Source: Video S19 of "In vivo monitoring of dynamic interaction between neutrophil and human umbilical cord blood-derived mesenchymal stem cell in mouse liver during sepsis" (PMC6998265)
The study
The authors give mice saline or human umbilical cord blood mesenchymal stem cells intravenously, inject lipopolysaccharide (LPS) 24 h later to induce sepsis, and film host cells in the liver of living, anaesthetised mice by two-photon microscopy.

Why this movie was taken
It is the control (saline, no stem cells, no LPS) in a set of four conditions in CX3CR1-GFP+/− mice. Green is GFP in CX3CR1-expressing cells, which the authors take to be hepatic stellate cells in this set; blue is second harmonic generation, used to show fibrillar collagen. Red is reserved for labelled stem cells, not given here. The paper does not explain the small cyan spots or the diffuse green areas. Single panel; stated settings are 1 µm steps over 40 µm depth, every 60 s; the printed clock runs from 0 to 31 min. Scale bar 40 µm.

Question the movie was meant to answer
Without LPS or stem cells, how many GFP-positive cells are seen in the liver, where are they, what shape are they, and do they move?

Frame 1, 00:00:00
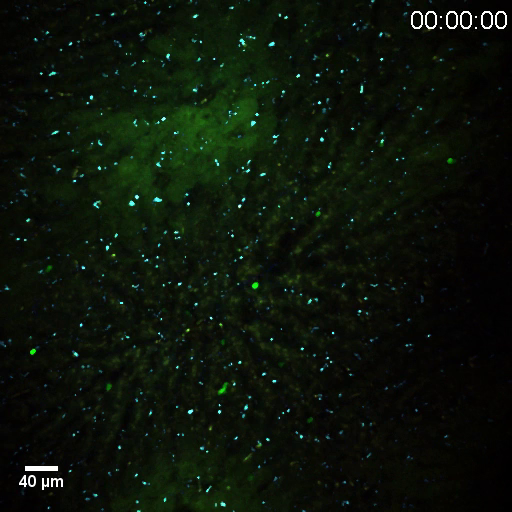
The system is resting mouse liver, where plates of hepatocytes border sinusoids that carry blood from portal tracts to central veins. Stellate cells lie between hepatocytes and sinusoidal endothelium, storing vitamin A and, after injury, making collagen. Leukocytes patrol the sinusoids. LPS can make endothelium and resident cells recruit leukocytes; this saline control sets the baseline for how many CX3CR1-GFP cells are present and whether they move.

The tissue looks uninflamed: about eight distinct GFP-positive cells, plus a few faint ones, lie scattered across roughly 600 µm without clustering. Most are compact and round, about 8 µm across, and one is elongated. The authors take them to be stellate cells, but in other work CX3CR1 marks mainly monocytes and some macrophages and dendritic cells, and stellate cells usually have branching processes, so monocytes are a serious alternative. Dark lines converging below the field's centre are probably sinusoids around a vessel, most likely a central vein.

The second-harmonic channel shows no clear collagen bundles. The many small spots could be retinoid droplets in stellate cells, which autofluoresce, but this is a guess. The diffuse patch, with no cell outlines of its own, is probably hepatocyte autofluorescence. One frame cannot show motility.

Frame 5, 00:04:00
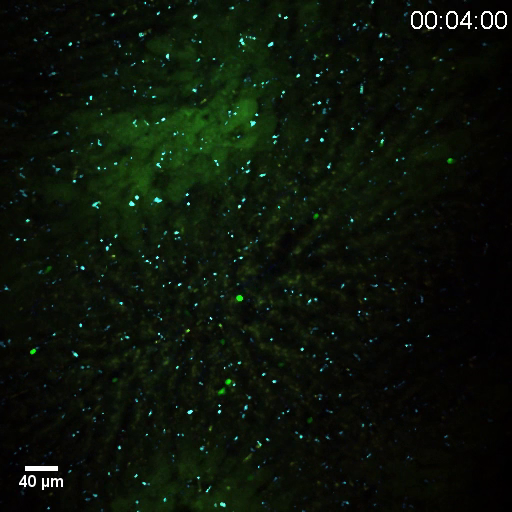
A few of the CX3CR1-GFP cells are crawling through otherwise quiet liver, while the others hold their places. The bright round cell near the centre advances about 24 µm in small, steady steps, roughly 6 µm/min. A dimmer cell to its lower left covers about 12 µm, and one to its upper right only about 4 µm. The fixed autofluorescent spots around them rule out tissue drift. Blood would carry a free cell out of view within seconds, so these cells are probably gripping sinusoidal endothelium and crawling on it.

All three head roughly toward the converging sinusoids, which would be downstream if that is a central vein; three tracks are too few to show directed migration. Round cells travelling this far fit patrolling monocytes better than stellate cells, which are normally anchored, though the stationary cells could be another type.

The cell I called elongated now resolves into two bodies about 14 µm apart, so it was probably two touching cells; division is less likely this quickly.

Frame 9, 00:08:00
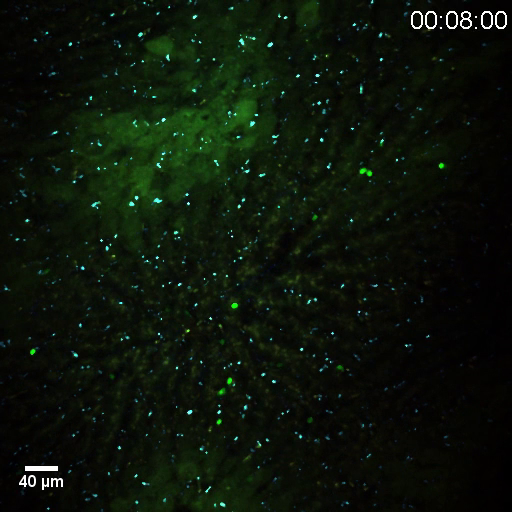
CX3CR1-GFP cells are probably turning over in the sinusoids of this healthy liver, with blood-borne cells arriving, catching on the wall and staying for minutes. By 6 min a bright round cell appears below the resting pair. It moves about 30 µm toward that pair within a minute, then nearly stops. At 7 min another appears in the upper right and holds its position, and by 8 min a second, equally large cell lies against it. Arrival fits better than division, since neither cell is reduced in size. A dimmer cell also appears below and right of the pair at 8 min.

Movement comes in bursts. The far right cell is still until 6 min, shifts about 11 µm inward in one minute, then almost halts, while the central cell slows to about 3 µm/min. The pair and the bright far left cell stay put. The dim lower-left cell stops creeping inward at 7 min and starts back.

Sudden appearance and stop-and-go movement further favour circulating leukocytes, probably monocytes, over anchored stellate cells. Beyond the diffuse patch, one hepatocyte-sized body has doubled in brightness since the start while the tissue beside it has not. That suggests a change inside a hepatocyte, although a small depth shift could also expose it.

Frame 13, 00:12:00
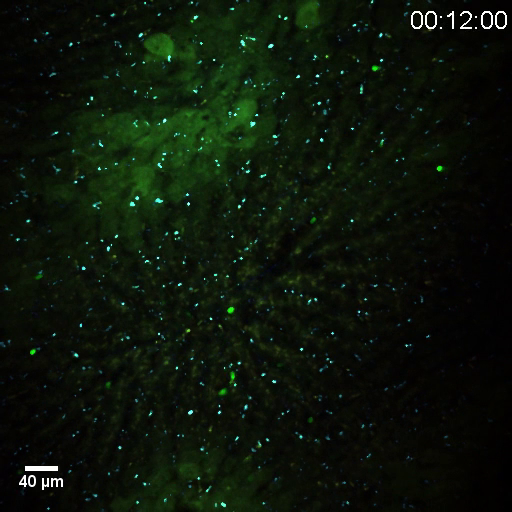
CX3CR1-GFP cells are leaving the sinusoids as well as entering them, so their lodging here is temporary. Both upper-right newcomers vanish between 8 and 9 min, as does the cell that had stopped below the resting pair; the dim newcomer right of the pair is gone by 10 min. Neighbouring cells and autofluorescent spots persist, so these cells probably detached into the blood; moving out of the imaged depth is the alternative. Another cell, faint at 9–10 min, is bright by 11 min near the top right and stays, either settling or rising into focus. There is no build-up.

The dim lower-left cell has reversed. Having crept inward until 7 min, it retraces nearly the same path about 12 µm outward, which argues for active crawling within one channel rather than passive drift. A faint cell at the far left also creeps about 12 µm outward, so my earlier hint of shared inward movement fails. The central cell covers about 7 µm, while the bright far left cell stays fixed. By 12 min the upper cell of the resting pair has stretched and shifted about 6 µm, so it was paused rather than anchored.

In uninfected mouse liver, CX3CR1-GFP cells likewise crawl along sinusoids on complex tracks (PMC4072804), though GFP alone cannot prove identity here.

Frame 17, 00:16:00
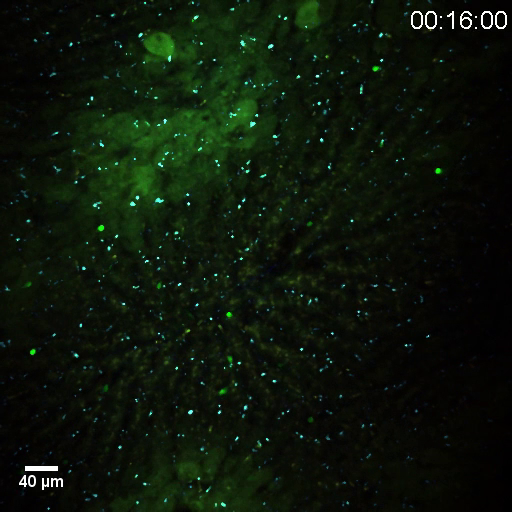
The liver keeps exchanging CX3CR1-GFP cells with, most likely, the sinusoidal blood. A bright cell absent at 13 min appears at 14 min at the lower edge of the diffuse autofluorescence, drawn out to about 20 µm. By 15 min it is round, about 13 µm further on, and at 16 min it has not moved. This probably shows a cell sliding along a sinusoid and then arresting, although movement during the depth scan could itself smear a round cell. A fainter cell appears at 14 min left of the central cell and crawls about 8 µm in two minutes, brightening as it goes.

The upper cell of the former pair leaves its neighbour, moving about 20 µm toward the converging sinusoids at roughly 5 µm/min, close to the central cell's initial speed. The faint far left cell instead moves about 15 µm outward, and the dim lower-left cell about 5 µm outward, so there is still no common direction. The central and far right cells creep about 5 µm or less, and the bright far left, top right and lower pair cells hold still. Such variety suits patrolling monocytes that pause, while the fixed cells could be residents. Still, nothing clusters.

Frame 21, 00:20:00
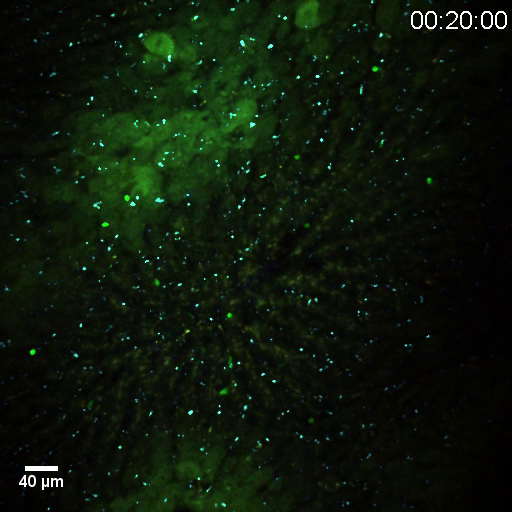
The CX3CR1-GFP cells keep turning over and crawling without gathering. A bright round cell appears at 18 min at the edge of the diffuse autofluorescence, about 40 µm from the recently arrested cell, and a dimmer one appears above the converging sinusoids at 19 min. Both stay nearly in place. The faint far left cell crawls on outward, about 40 µm since 8 min, and fades near the edge of the field by 19 min, so it probably crawled deeper or out of view rather than detaching suddenly.

Opposite paths and a reversal argue for active crawling. The dim lower-left cell goes about 26 µm further outward at roughly 7 µm/min, slowing by 20 min, while the far right cell jumps about 11 µm inward between 18 and 19 min. The cell that left the pair advances another 7 µm inward until 18 min, then backs about 9 µm outward by 20 min, stretched along its path. Blood flow alone would not carry cells both ways. In uninfected mouse liver, CX3CR1-GFP cells crawled independently of flow direction at about 7 µm/min (PMC4072804); in healthy tissues studied, blocking the integrin LFA-1 detaches patrolling monocytes (PMC5742122).

The arrested cell stretches and restarts, moving about 7 µm, whereas the central cell has stalled. Arrest is therefore reversible.

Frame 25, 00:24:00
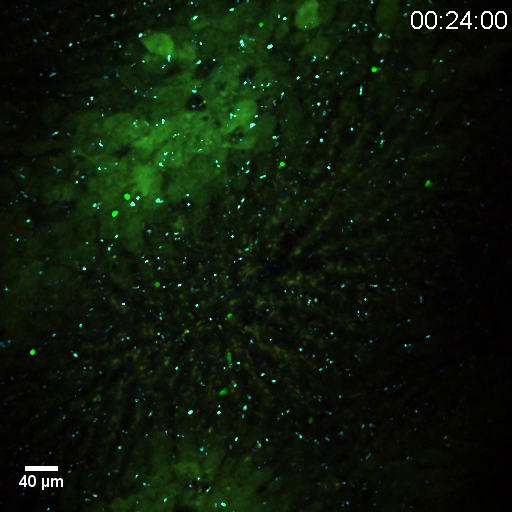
The CX3CR1-GFP cells continue to alternate between crawling, pausing and brief lodging. The cell that restarted at the edge of the autofluorescent patch keeps crawling, stretched along its path. It covers about 17 µm at roughly 4 µm/min and closes to about 25 µm from its settled neighbour; one approach is not evidence of recruitment.

The cell above the converging sinusoids brightens and shifts about 19 µm in all, mostly in two bursts. At 23 min it appears as two bodies about 7 µm apart, then as one by 24 min. A second cell touching briefly, or movement during the depth scan, explains this better than division.

Right of the convergence, a cell appears at 21 min and is gone by 24 min, probably attaching and then detaching. By contrast, the upper-right cell present since the start is lost by 23 min after creeping about 20 µm inward at under 1 µm/min and dimming all the way; that fits a slow move out of the imaged depth. A dim cell appears near the top at 22 min and is still there at 24 min. The dim lower-left cell, followed without a break, turned again at 21 min and has come back about 12 µm inward. A second reversal strongly supports active crawling. The rest barely move, and numbers stay steady.

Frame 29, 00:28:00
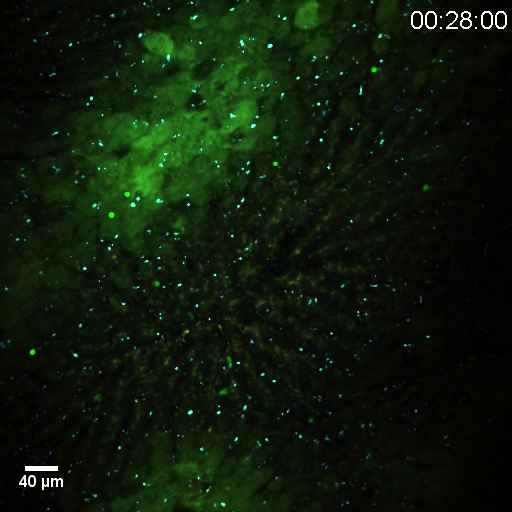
The liver's CX3CR1-GFP cells have entered a quieter spell, with crawling cells arresting and two more cells lost. The elongated cell at the edge of the autofluorescent patch backs off a few micrometres, then rounds up by 26 min and stays put. It probably lost its polarity as it stopped. Its gap from its settled neighbour widens from about 25 to 31 µm, so their approach did not lead to contact.

The central cell, followed since the start, is lost: it crawled about 48 µm overall to the convergence, dimmed and shrank from about 15 min, leaves only a trace at 27 min and is gone by 28 min. That slow fade fits moving deeper, perhaps into or beneath the vessel there, better than sudden detachment. The dim cell near the top is gone by 25 min.

The top right cell, still for 14 minutes, slips about 12 µm away by 27 min and is back in its old place at 28 min, while the spots around it do not move. It was holding on rather than built into the tissue. The cell above the converging sinusoids crawls about 10 µm in two minutes, then stalls; the far right cell shifts about 6 µm. The diffuse patch keeps brightening while the fixed spots hold their places. With about eleven cells left and no lasting arrivals, exchange still produces no build-up.

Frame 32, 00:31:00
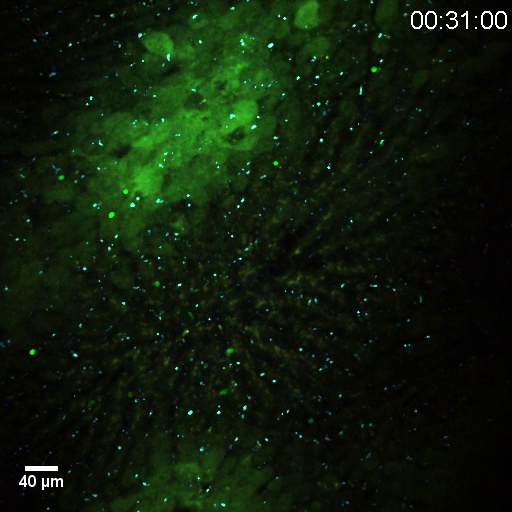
The liver ends the movie as it began, with sparse CX3CR1-GFP cells that crawl, pause and turn over without clustering. The upper cell of the former pair restarts, stretched at first, and moves about 10 µm toward the converging sinusoids at roughly 4 µm/min, rounding up by 31 min. The dim lower-left cell turns a third time and shifts about 9 µm outward, so direction remains individual.

Arrivals resume. At 29 min a dim cell appears near the dim lower-left cell and stays. Several other faint cells show up around the former pair and to its lower left at 29–30 min and mostly last only a frame or two; these are probably blood cells passing or catching briefly. A bright cell appears left of the autofluorescent patch at 31 min, probably having just attached. The far right cell fades over two minutes and is then lost, which suits a slow move out of the imaged depth better than sudden detachment.

About twelve cells remain, against eight plus a few faint ones at the start. This baseline of scattered, mostly round, stop-and-go cells resembles patrolling monocytes more than anchored stellate cells, but the longest-stationary cells remain unidentified.

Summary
In resting liver, sinusoids carry blood between hepatocyte plates, and leukocytes can lodge on or crawl along their walls. Here CX3CR1-GFP cells stayed sparse and turned over without gathering. From 0 to 4 min the central cell crawled at about 6 µm/min while most others stayed still. New cells appeared at 6–8 min; three bright ones vanished together by 9 min, suggesting brief attachment followed by detachment. From 14 to 24 min more cells arrived, stretched, stopped and restarted. One dim cell reversed three times, at 7, 21 and after 28 min, at first along nearly the same path; a cell from the original pair backed up at 18–20 min. Such reversals argue for active crawling rather than passive carriage by blood. The central cell crawled about 48 µm in all, then dimmed and was lost at 27–28 min. A quieter spell at 24–28 min gave way to new arrivals, many of them brief, by 31 min. In uninfected mouse liver, CX3CR1-GFP cells crawl in sinusoids at about 7 µm/min regardless of flow, while others pass through quickly (PMC4072804), so patrolling monocytes are the likeliest identity; GFP alone cannot exclude other cells. Some gradual losses probably reflect cells moving out of the imaged depth. No collagen bundles became evident.

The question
Without LPS or stem cells, about eight distinct GFP-positive cells, plus faint ones, were visible at 0 min; about ten to twelve were visible later, ending near twelve. They were scattered through the parenchyma, probably in sinusoids, with no lasting clusters. Most were compact and round, about 8 µm across, stretching at times while crawling. Many moved, usually in bursts of 4–7 µm/min between pauses, while three never visibly moved. The movie answers number, shape and movement clearly for this field, but location only partly, because vessels are unlabelled. It does not establish that the cells are stellate; their shape and movement argue against that. In the authors' own stellate-cell movie and their LPS-only movie, many GFP cells are instead larger and branched, and look fixed in place. One field cannot give a population average, and such differences between single fields need not be caused by treatment.

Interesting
First, the bright far left cell, the elongated lower cell of the pair and a dim lower cell held position for all 31 min while others crawled. They could be resident macrophages or dendritic cells, or arrested monocytes: the top right cell, still for 14 min, slipped about 12 µm away and returned, so stillness alone does not prove residence. I am sure of the immobility, not the identity. Longer imaging with Ly6C, F4/80, CD11c and desmin staining would test this.

Second, bright and dim GFP cells both include movers and non-movers. In uninfected liver, Ly6C-bright CX3CR1-GFP cells did not crawl and Ly6C-negative ones did (PMC4072804), so the crawlers here are probably mostly patrolling monocytes and the one-frame visitors could be classical ones. Brightness is a poor guide, because single cells brightened and dimmed severalfold as they crawled, probably with depth. Ly6C labelling, a vessel dye and LFA-1 blockade would test subset and crawling.

Third, the diffuse patch nearly doubles in brightness, and single large cells beyond it, probably hepatocytes, brighten three- to fivefold. One starts at about 4 min and levels off by about 17 min while tissue beside it barely changes. Most fixed spots visible at the end were there from the start, so a change inside hepatocytes, such as altered metabolism or laser stress, seems likelier than a large depth shift; a slow small shift remains possible. A companion movie of capsular cells supports this: one hepatocyte-sized cell brightens about fivefold within minutes while the collagen around it stays sharp. Spectral or lifetime imaging at different laser powers, with depth registration, would separate these.

